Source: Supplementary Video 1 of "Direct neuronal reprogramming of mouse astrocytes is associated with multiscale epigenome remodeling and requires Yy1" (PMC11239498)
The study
The authors use lentivirus to express the transcription factor Neurogenin2 (Ngn2), or a form of it that resists phosphorylation (PmutNgn2), in cultured astrocytes from the cerebral cortex of 5-6-day-old mice, as a way of trying to turn glia into neurons. They compare the two forms by staining, live imaging and genomic methods.

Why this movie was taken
It is the Ngn2 example from the live imaging; a companion movie shows PmutNgn2. The virus carries doxycycline-inducible Ngn2-IRES-GFP, so GFP marks transduced cells that have switched on the construct; it fills cells and is not a marker of cell type. One greyscale panel, apparently the GFP fluorescence channel, in which cells without GFP are not seen. Widefield microscope, 10x objective; GFP images were taken every 4 h. The printed clock runs from 0 to 160 h; its zero relative to doxycycline addition is not stated. Scale bar 50 µm.

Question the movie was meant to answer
When does GFP appear in Ngn2-transduced cells, and what happens to the shape, position and survival of each cell over time?

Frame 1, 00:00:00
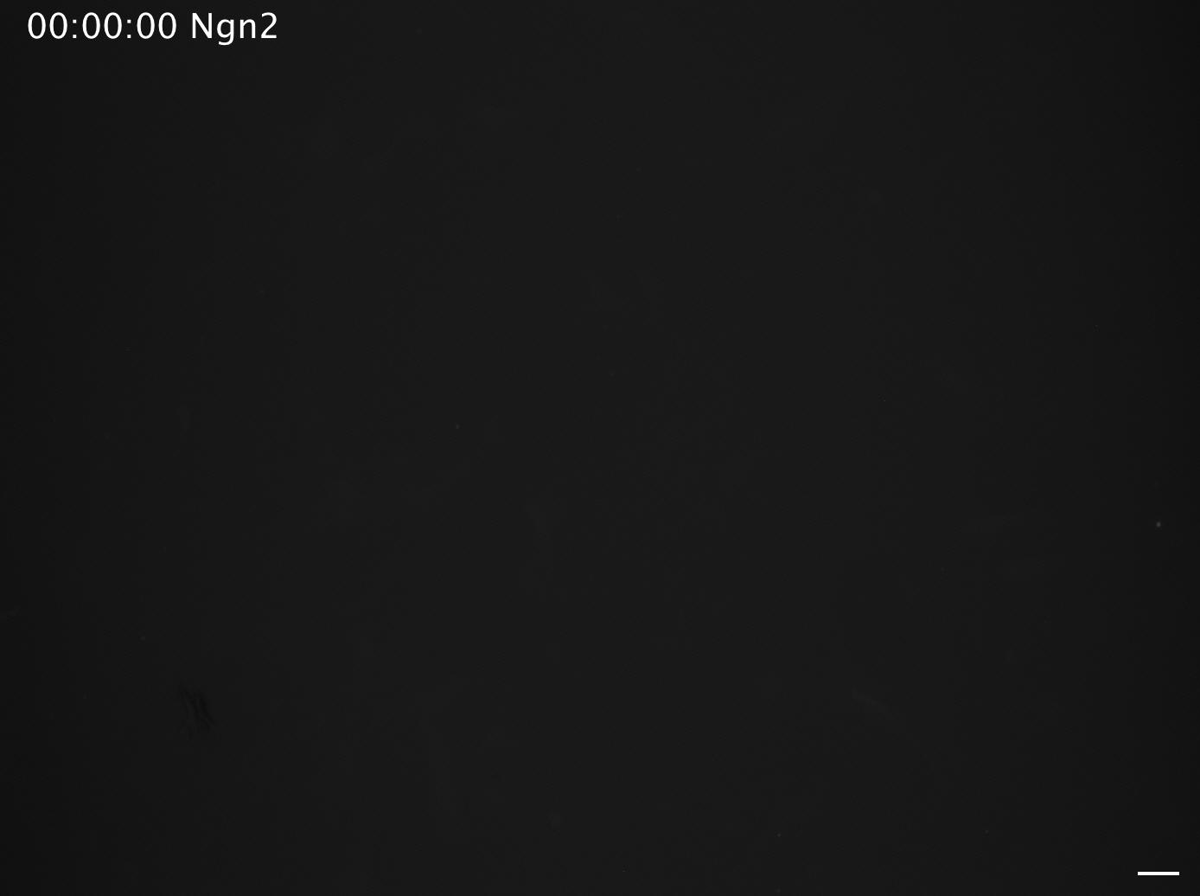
The culture is a layer of postnatal cortical astrocytes, flat, spread glia that support neurons in the brain and, in mice of this age, can still divide. Some carry a lentiviral cassette that stays off until doxycycline lets the transactivator drive one transcript encoding both Ngn2 and, through the IRES, GFP. Ngn2 is a proneural bHLH factor that pairs with E-proteins, binds E-boxes and turns on neuronal genes such as NeuroD factors during cortical development. An astrocyte must also silence its glial programme, rebuild its cytoskeleton and shift its metabolism, and many cells die in that attempt in other reprogramming work. The movie tests which transduced cells switch on, whether they leave the flat glial shape for a small soma with thin processes, and whether they survive.

At clock zero the cassette is essentially silent or only beginning to act: almost no GFP is detectable as recorded. Only strong brightening reveals faint, broad or elongated patches, many roughly 50-100 µm across, the size of spread astrocytes. They are probably cells with very little GFP, though autofluorescence could look the same. No cell shows a neuronal shape, but untransduced astrocytes are invisible here, so the dark areas need not be empty.

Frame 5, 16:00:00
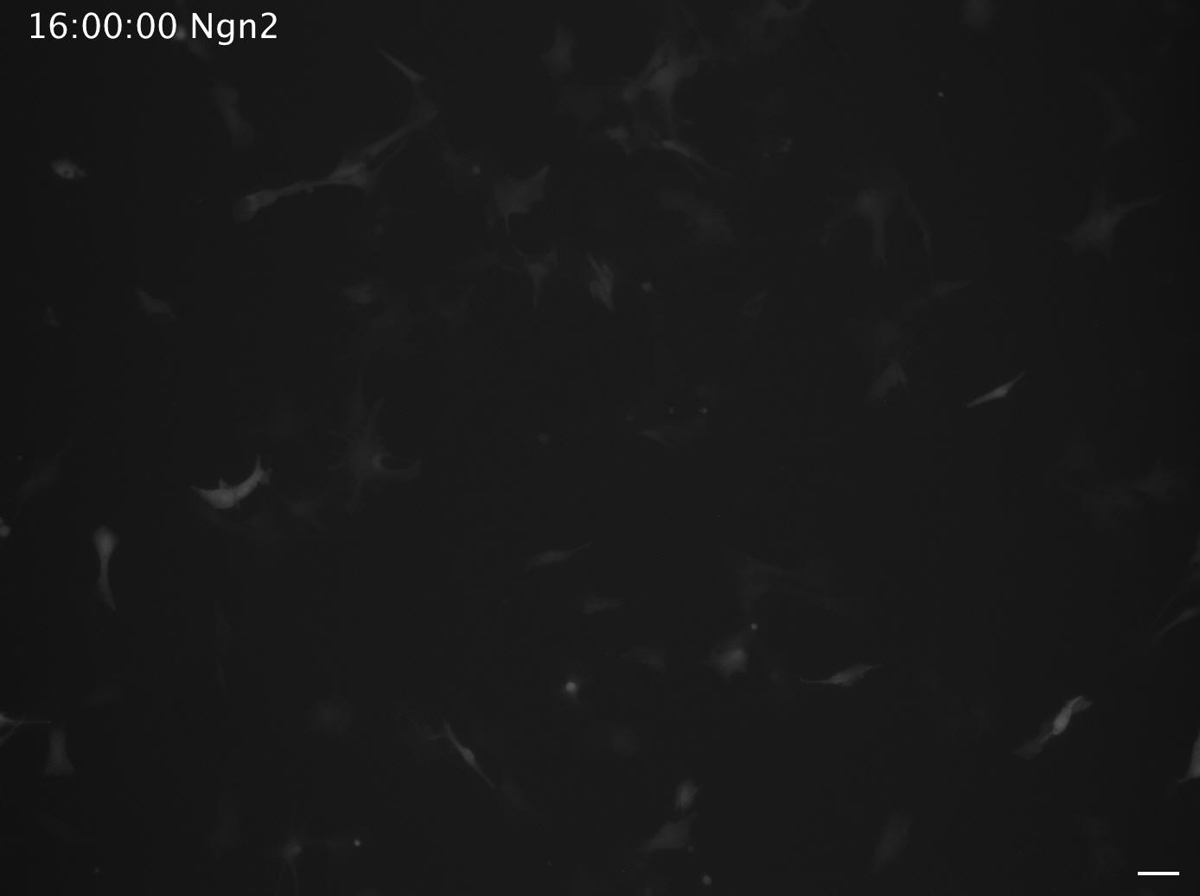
The transduced astrocytes switch on the cassette during this interval, one after another. A few faint GFP cells show by 4 h, more by 8 h, and dozens by 12-16 h, while those already on keep brightening. A stable reporter accumulating after induction would behave this way. GFP only approximates Ngn2, which is rapidly degraded in other systems (PMC4148594). The wide range of brightness probably reflects vector copy number, insertion site and transactivator level, though compact, thick cells also look brighter in widefield.

Most GFP cells are still glia-like: broad, polygonal or star-shaped with blunt processes. One of the first cells on is already slender, with thin arms about 160 µm tip to tip at 8 h; by 12 h a short bright spindle with a round body against it lies there. Such a shape, present while GFP is only just appearing, need not come from Ngn2. Other bright spindles and a crescent-shaped cell are more compact, but cultured glia also adopt such shapes as they migrate. One elongated cell appears rounded at 12 h, with a dimmer, spread cell close by at 16 h. This could be rounding and respreading, or a division; 4 h sampling cannot tell. I see no clear wave of death yet.

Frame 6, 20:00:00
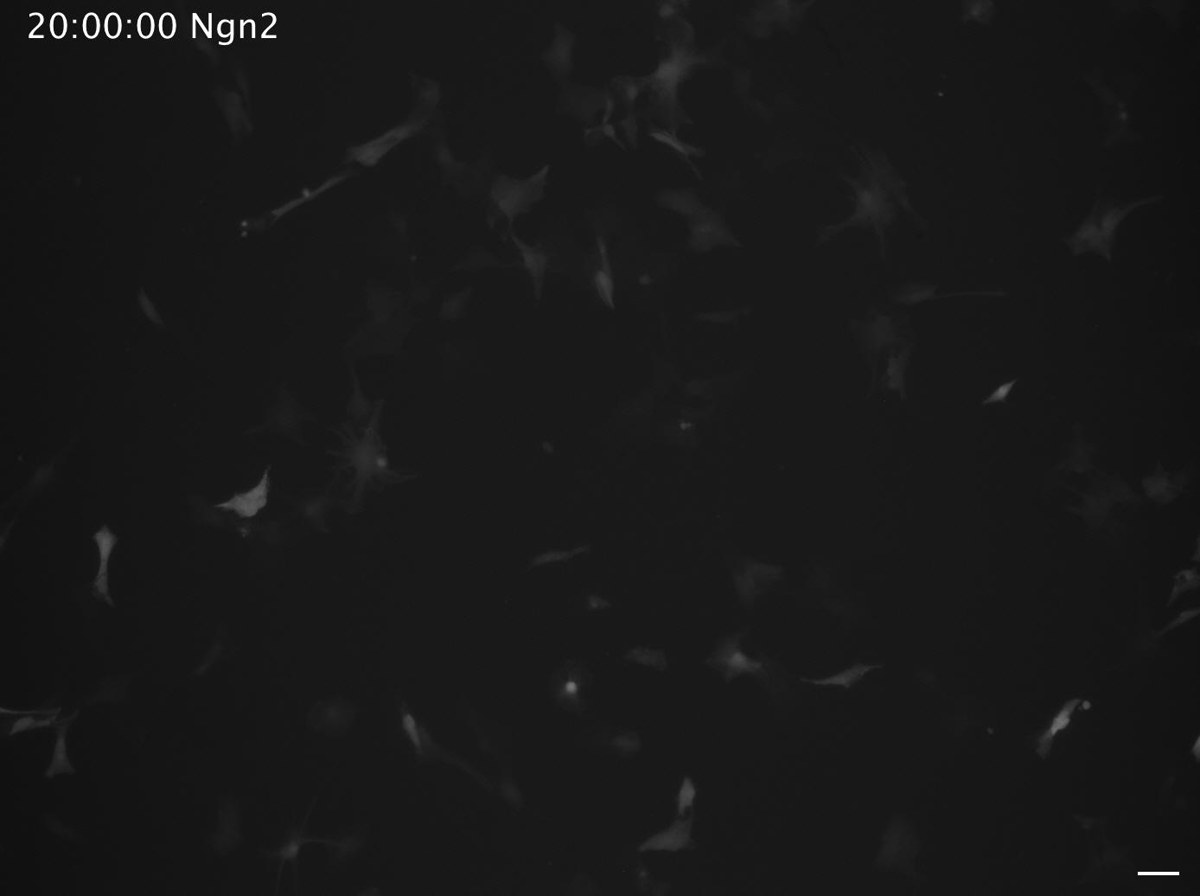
The GFP cells are now reshaping and moving more than they are brightening. The crescent-shaped cell pulls in its length and becomes a compact triangle, and a bright spindle shortens. Another spindle's cell body shifts by tens of micrometres. A long faint strand lies where it was, broad beside the bright body; it could be a trailing process of a migrating cell, or a second, dimmer cell that had been hidden under it. One faint cell now carries a thin straight process nearly 100 µm long. It could be an early neurite, but a trailing glial process would look the same, so conversion is still unproven. Most other cells stay spread or star-shaped.

The first signs of stress or loss also appear. The long cell's broad end has thinned, with small round bodies at its tip and side, and another bright cell has a round body at its end. These may be blebs from actomyosin contraction or fragments of dying cells. A small bright cell near the edge has vanished, probably detached or dead, although it could have crawled out of view. Whether Ngn2 causes this cannot be told without a control.

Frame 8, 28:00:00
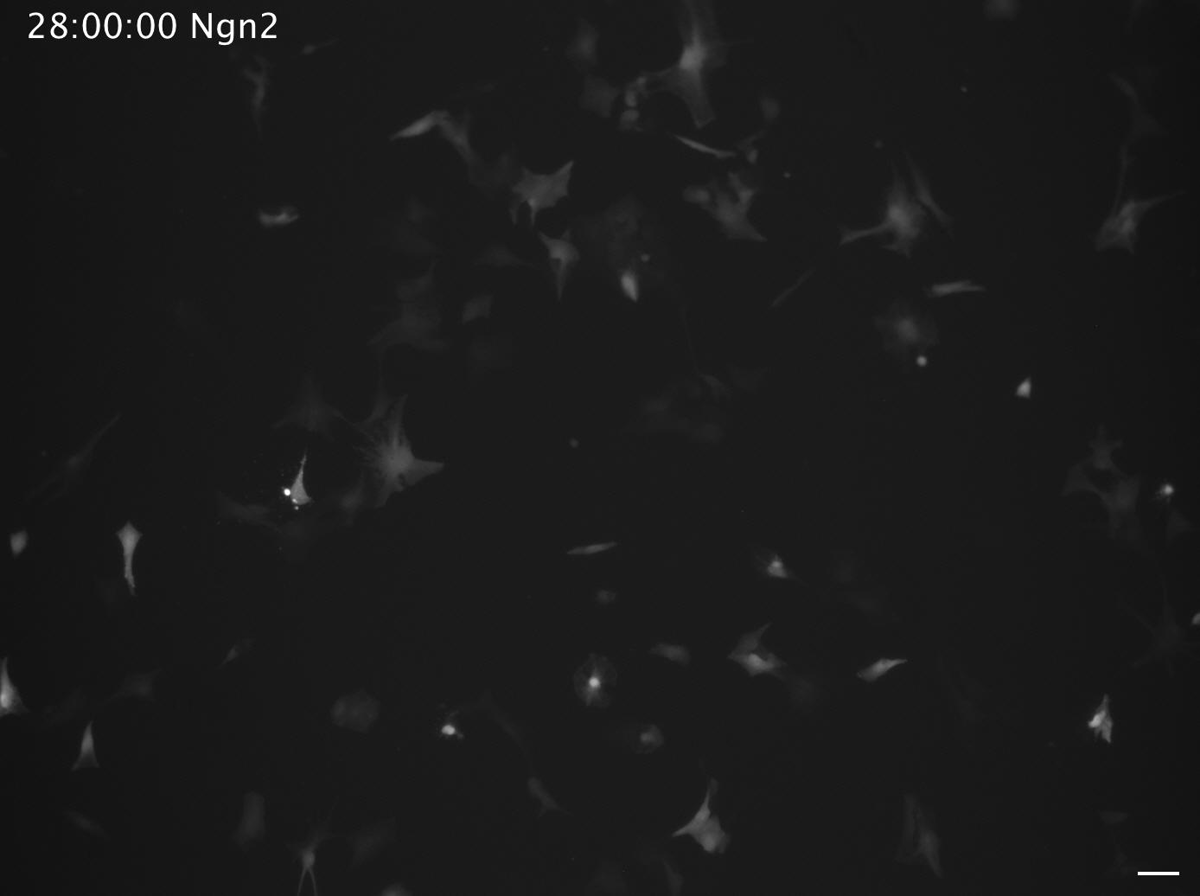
The GFP cells now diverge: many broad, star-shaped astrocytes keep accumulating reporter and stay spread, while several bright spindles contract. The former crescent cell stretches into a slender shape by 24 h, then shrinks by 28 h beside an intensely bright round body with fine specks around it. The spindle that had moved off its faint strand becomes, by 24 h, a small bright soma with a thin process at each end, about 90 µm tip to tip. The strand proves to be a separate, dimmer spindle. By 28 h the dimmer spindle is gone, and one bright compact body with specks lies between their former positions, probably the brighter cell contracted, though the two cannot be told apart for certain. Failing adhesion and actomyosin-driven blebbing would explain such changes; they may be early death or a reversible stress response, and some specks may be a dead neighbour's debris.

The earlier "long cell" has become two separate GFP bodies that both persist, so it may have been two overlapping cells, or one that divided or broke. The candidate neurite is gone; a short spindle lies where its cell was, favouring a transient glial process if this is the same cell. The thin-processed shape at 24 h is the nearest to a neuron so far, but it has not lasted.

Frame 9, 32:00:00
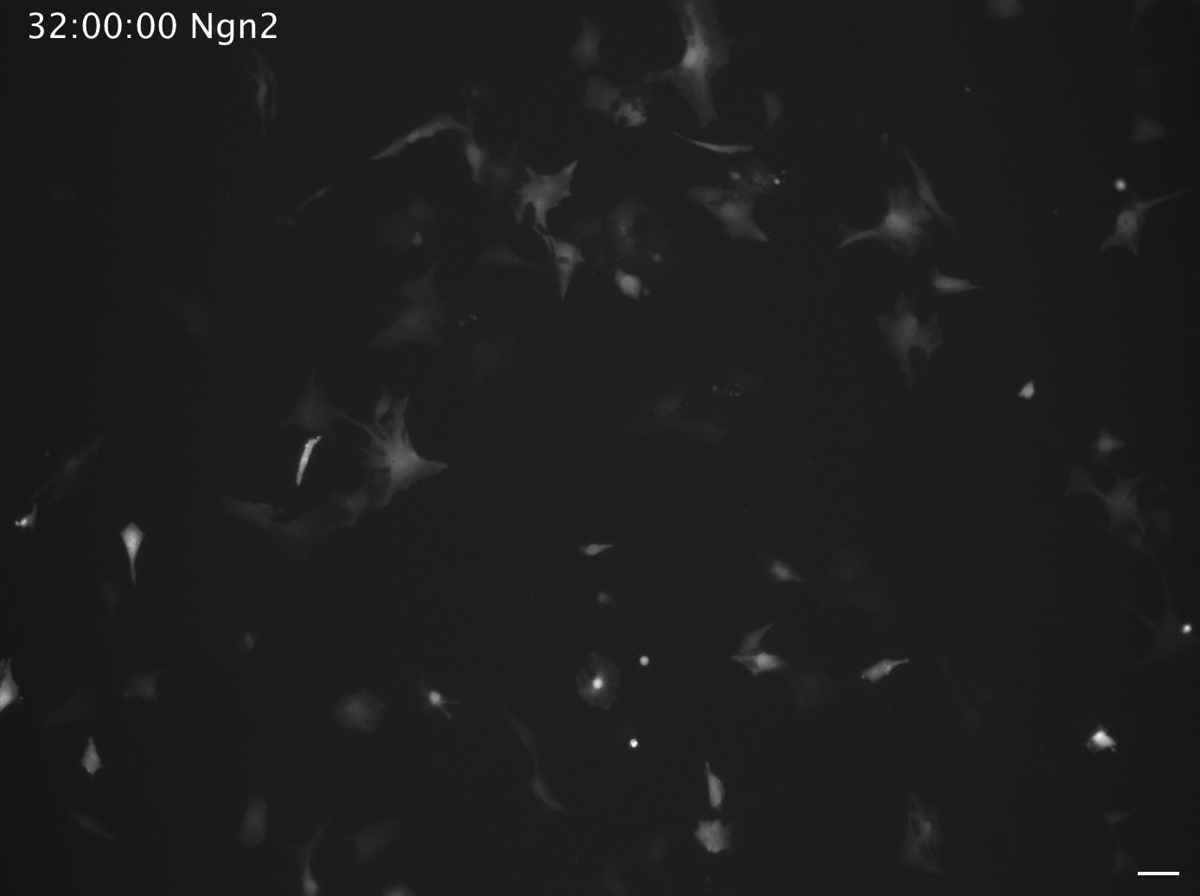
The GFP cells prove plastic, because two that had contracted have recovered. The former crescent cell has lost its bright companion body and stretched back into a smooth spindle, so that body was probably a shed bleb or a neighbour's debris. The compact body seen at 28 h is replaced by a small soma with short branched processes about 35 µm away, back near where the thin-processed cell lay at 24 h. It is probably the same cell, having rebuilt adhesion and actin protrusion, whereas its dimmer neighbour does not return. The processes are shorter than at 24 h, so conversion is not advancing steadily.

Elsewhere, two faint spread cells are apparently replaced by bright balls about 10-15 µm across. Rounding for mitosis or detaching to die would look alike, and whether they respread should help decide. Low in the field, two bright cells that overlapped at 28 h are apart again, as they were at 16-24 h, so this is no fresh division. Clusters of fine specks near the upper cells suggest that some cells are fragmenting, while most star-shaped glia stay spread.

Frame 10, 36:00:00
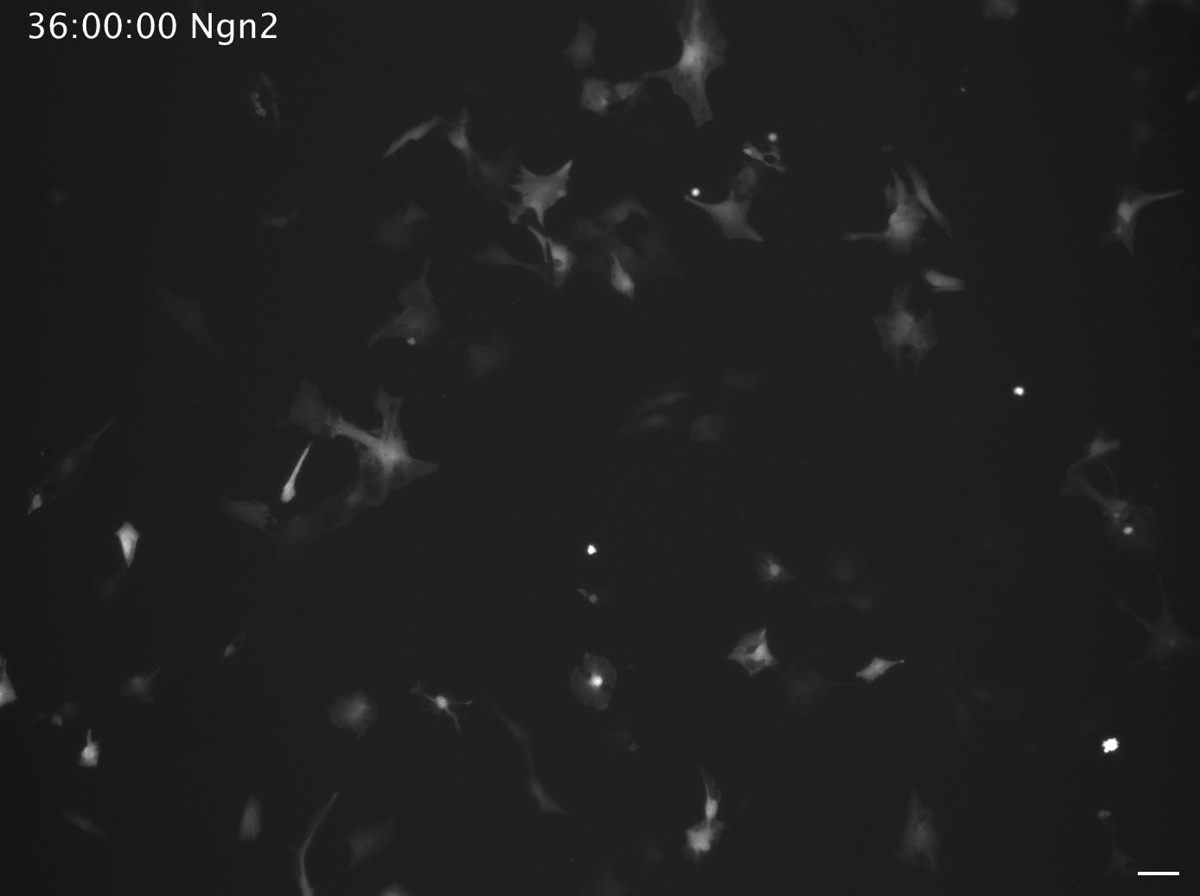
The surviving GFP cells are splitting further between process growth and rounding. The small branched cell that recovered earlier now extends several thin processes, spanning roughly 70 µm. The bright spindle beside the large star-shaped astrocyte has gathered its GFP into a small soma at one end, with a single tapering process. Such polarity would fit microtubule-supported outgrowth in early neuronal conversion, but migrating glia can look alike, so persistence is the test.

The two bright balls in the lower centre are gone, leaving at most a faint remnant and no obvious respread bright cells, which favours detachment and death over mitosis. Two other compact cells have since become bright balls, and a third is now a lobed, blebbed body, probably dying though not yet proven so. The two cells low in the field both persist and now touch. Most spread astrocytes survive and stay glia-like, though the large star has drawn its cytoplasm into a thicker arm.

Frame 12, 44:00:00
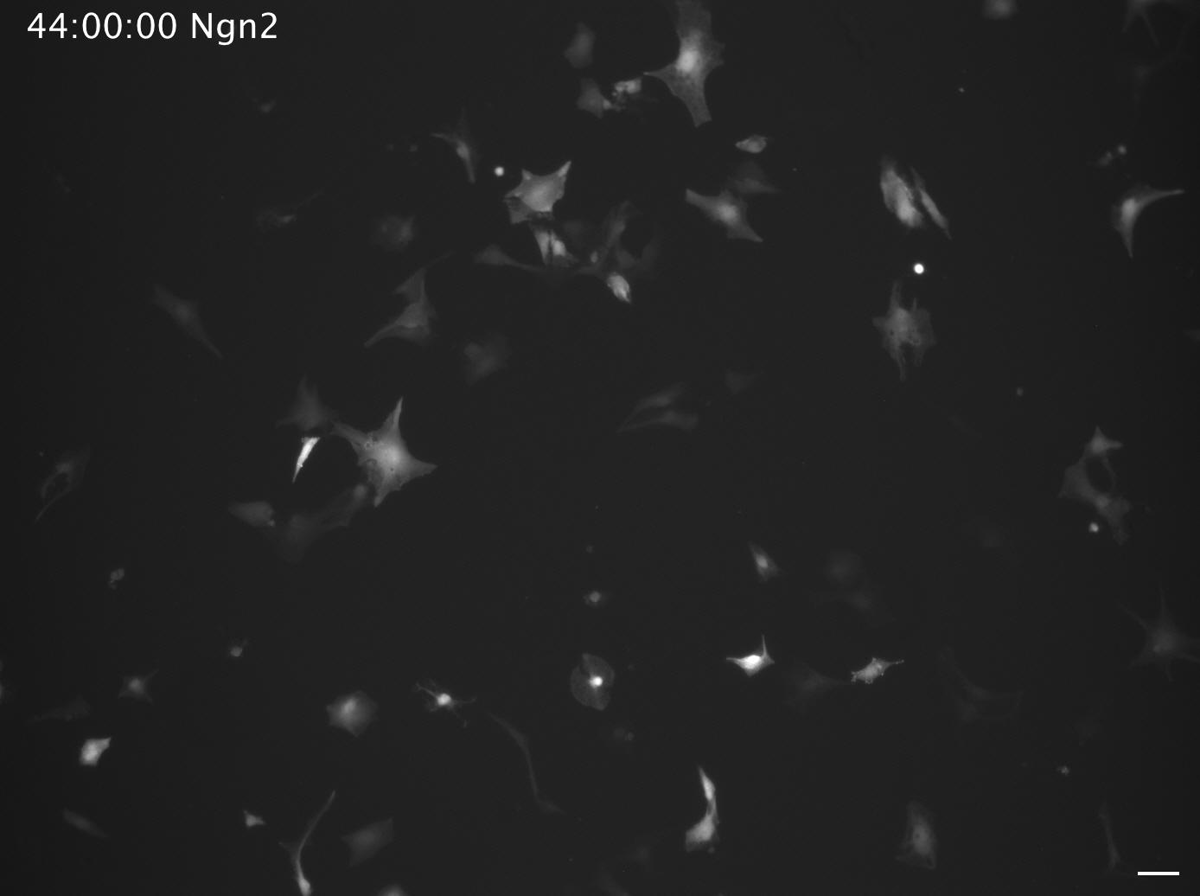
The culture is now losing cells steadily while the survivors keep remodelling. The lobed body and the two bright balls seen at 36 h are gone by 40 h, leaving at most faint specks, so all three probably died and detached. Two more spindles round up, one by 40 h and one by 44 h. A bright kite-shaped cell is replaced by a dim wisp, then a small fragment, as if its membrane ruptured and soluble GFP leaked out, though detachment would look similar.

The single-process cell fails the persistence test: it retracts by 40 h, then tapers the opposite way, which better fits a motile or stressed glial cell. The small branched cell keeps a compact soma and thin processes, but without clear extension. A spread cell in the lower field has contracted into a bright soma with short pointed arms, another candidate only. The low pair overlaps again, as it did at 28 h. The large star has respread, and many glia-like cells persist.

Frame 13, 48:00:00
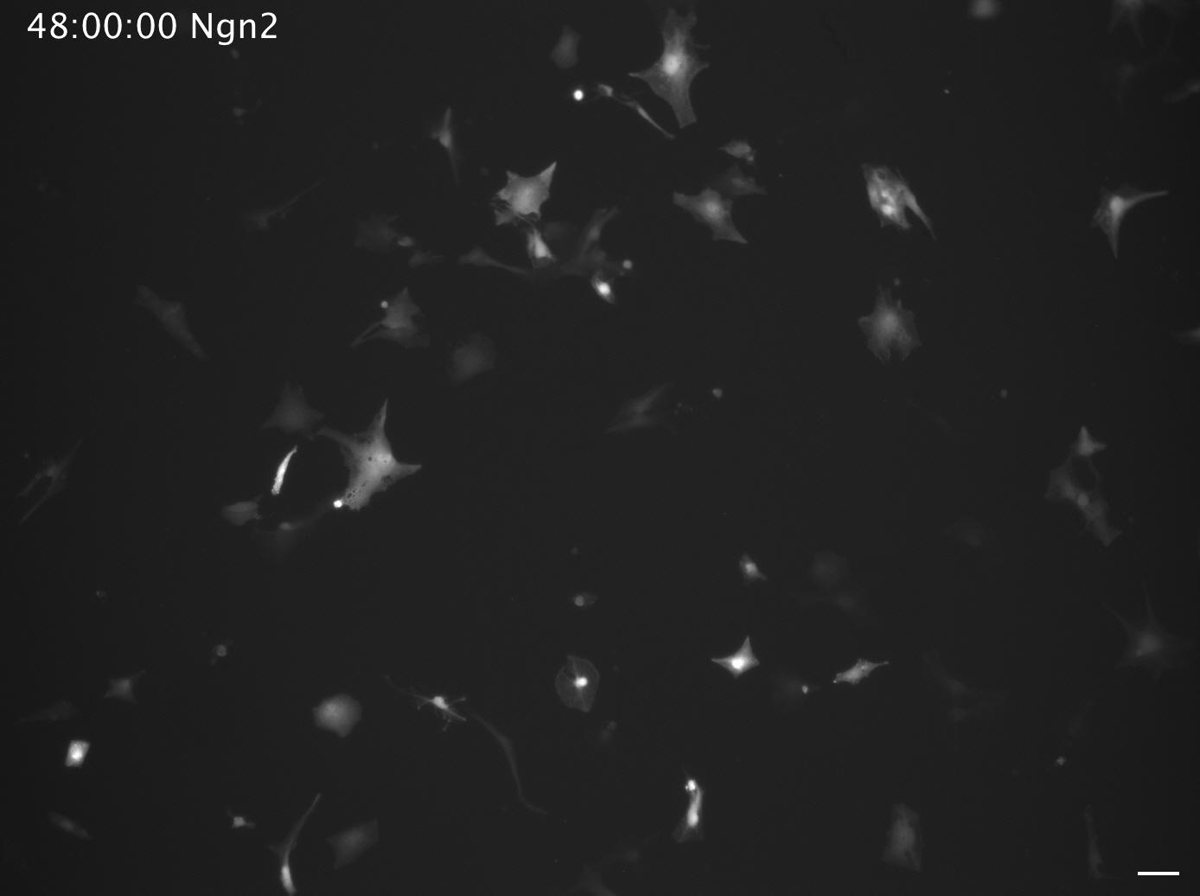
The cells continue to turn over, but the small branched cell now makes the strongest case yet for early conversion. It keeps a compact soma, extends a faint, thin process roughly 50 µm long and adds short fine branches, as microtubule-supported neurite growth would. A remodelling glial cell could still look like this, and the long faint strand beside it may belong to a neighbour.

The two balls seen at 44 h are gone, again favouring death and detachment over mitosis. New balls appear: one where the upper cell cluster was, now beside a slender spindle, and one touching the large star, probably the nearby faint cell rounding up. The low pair is narrower and now carries a bright ball at its upper end, so one of the two may be starting to die.

The star stays spread but gains dark, GFP-excluding holes in one arm, probably vacuoles from stress or uptake. The bright-soma candidate broadens its points without extending neurites, and most spread cells remain glia-like.

